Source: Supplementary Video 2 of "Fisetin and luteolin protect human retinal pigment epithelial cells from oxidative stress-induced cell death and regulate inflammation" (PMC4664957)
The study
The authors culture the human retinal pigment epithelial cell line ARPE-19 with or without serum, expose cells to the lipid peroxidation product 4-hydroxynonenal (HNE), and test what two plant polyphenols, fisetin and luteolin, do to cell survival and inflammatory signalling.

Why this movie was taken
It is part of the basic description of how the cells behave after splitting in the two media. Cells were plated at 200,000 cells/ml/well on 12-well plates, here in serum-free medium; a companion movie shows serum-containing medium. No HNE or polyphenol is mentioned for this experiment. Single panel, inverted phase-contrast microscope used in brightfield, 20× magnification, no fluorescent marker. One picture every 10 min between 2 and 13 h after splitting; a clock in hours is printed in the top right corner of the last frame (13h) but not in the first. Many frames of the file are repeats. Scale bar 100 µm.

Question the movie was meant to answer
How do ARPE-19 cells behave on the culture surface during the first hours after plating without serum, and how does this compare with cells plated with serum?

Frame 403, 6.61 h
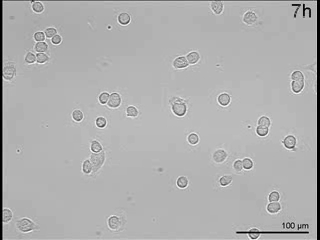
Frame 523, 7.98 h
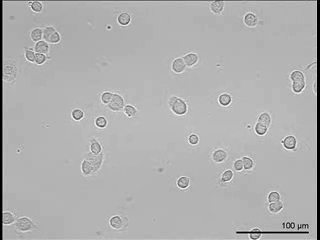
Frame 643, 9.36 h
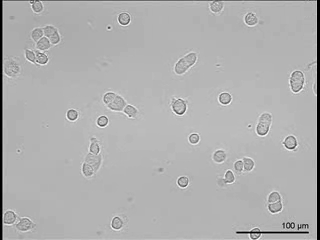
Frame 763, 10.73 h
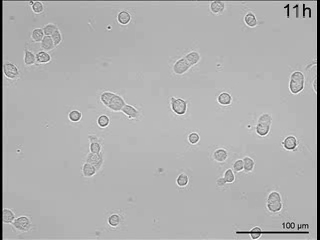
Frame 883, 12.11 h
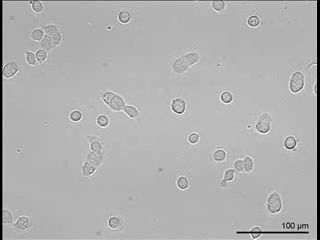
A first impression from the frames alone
Unconnected pairs smooth into capsules in one common window, whatever the age of their contact. Seen: between about 8.0 and 9.9 h all four pairs lose much of their waist. The far-right and lower-right pairs touched from 2 h, the upper central pair met at about 4.5-4.8 h, and the right-hand pair at about 6 h. If contact age set the pace, the old pairs should have compacted first. The far-right pair does have a smoother phase near 6.6 h but notches again before this window. Established: dissociation enzymes can strip surface cadherin, which cells must replace. Inference: compaction may follow a clock started at splitting (cadherin or catenin recovery, or a field-wide medium change) rather than one started at contact. Four pairs in one field could also coincide by chance.

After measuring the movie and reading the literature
Touching cell pairs narrow early, smooth out later
Touching pairs of retinal pigment cells begin losing their waist at scattered times after plating, but in four of six measured pairs the last trace of it disappeared between about 8 and 10 hours, a loose clustering that six pairs in one field cannot tell apart from individual variation.

When round cells touch and adhere, their shared contact can widen until the waist disappears. The first reader saw four pairs do this between about 8 and 10 h and suggested a clock started at splitting. The proposed cause cannot be tested here: there is no adhesion marker, no perturbation and no second serum-free field.

I recovered 65 unique pictures, registered them, and scored the waist of six pairs, the four named and two more. The ruler ranks drawn discs correctly, though it reads high. All four named pairs are smoother at 9.5-10.3 h than just before 8 h.

The timing depends on what counts as compaction. Early narrowing is scattered: at a score of 0.70 one of six pairs crosses inside the window, at 0.80 two of six. The right-hand pair closed most of its waist at 5.4-6.1 h. Far-right and left pairs had done 69% and 78% of their climb before 8 h. One old pair never finished, a further cluster pair never formed a capsule, and the upper central pair notched again near 10 h.

Near-final smoothing is different, and goes against my first reading. At 0.85 and at 0.875 four of six pairs fall in the window. At 0.80-0.875 the spread is tighter than random times would give (P 0.006-0.043), and smaller counted from splitting than from contact. But I tried 14 levels without correction, the best-window test never fell below 0.05, the agreement is absent at lower and higher levels, and four of six contacts began before filming.

Contact age alone does not explain the order: one pair reached 0.80 within about 0.7 h of touching, another needed at least six hours. Eight single cells show no shared size step, and no picture jump or reported medium change marks the window. In the serum movie two measured pairs closed at about 3-5 h, another stayed notched.

I narrowly favour pair-by-pair contact widening (0.52) over a loose permissive effect of time since splitting (0.38); a sharp clock is unlikely. Contact expansion is established, and compaction has been timed in other cell lines (nearest paper opened). What is left as new is a timing description of six pairs. The source text read and Figure 1 do not treat pairs; its supplementary figures could not be opened.

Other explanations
1) Slow, loose permissive process timed from splitting (adhesion-protein recovery after trypsin, or slow attachment without serum), acting mainly on final closure: about 0.38. For: 4 of 6 at 0.85-0.875 and the chance test above; FR, LR and LP drift up for hours; 0.25% Trypsin-EDTA used for passage; two serum pairs close earlier. Against: RH's early fast step, FR early, LM and the cluster pair never; best-window test not below 0.05; levels chosen after the fact.
2) Sharp common clock or medium change at 8-10 h: about 0.03. Against: early crossings; no large frame jump in the window; no common single-cell step; passages of the Methods that I read mention no medium change.
3) Contact age sets the pace: about 0.04. Against: RH within about 0.7 h to 0.80, LR at least 6 h, LM never. Limit: 4 of 6 contact ages are minimum values, and at 0.60-0.625 spread from contact is the smaller one (1.88 vs 2.28 h).
4) Optical artefact: about 0.03. For: field contrast steps near 5.9 h, peaks about 6.6 h, then declines; the score reads high and outlines fail in places. Against: drawn discs are ranked correctly, shape change is visible in the pictures, LM stays notched.

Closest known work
Nearest opened: PMC6361217 (passages): aggregation then compaction from single cells with timing specific to cell line (HC11, 4T1, T47D), dependent on E-cadherin and actin. Same kind of process; non-adhesive many-cell spheroids over days, not pairs. What is left as new: only a description of timing in six serum-free ARPE-19 pairs.
PMC3722483 (passages): how cadherins expand contacts; no RPE pairs or time since splitting in what I read.
PMC3203941 (passages): trypsinised keratinocytes lose junctional plakoglobin; supports enzyme effects on junctions, not a timed closure.
Search abstracts only: PMC5770047 (RPE cadherins), PMC2873939 (trypsin proteome), PMC9461702 (spheroid doublet fusion). No paper found on ARPE-19 pair compaction timing (7 queries); a limited search.

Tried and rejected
First outlines split RH late, replaced by depth-limited outlines. Failed values for UC and RH discarded. LM's score depends on the segmentation threshold but never holds 0.85 at any of them. Serum right-side pair: outlines failed, montage only. A field-wide jump at 8 h and a common single-cell area step were looked for and not found. My first report called the coincidence mostly selection and ran no chance test; the test partly went against that, so the verdict was softened. Supplementary figures could not be opened.

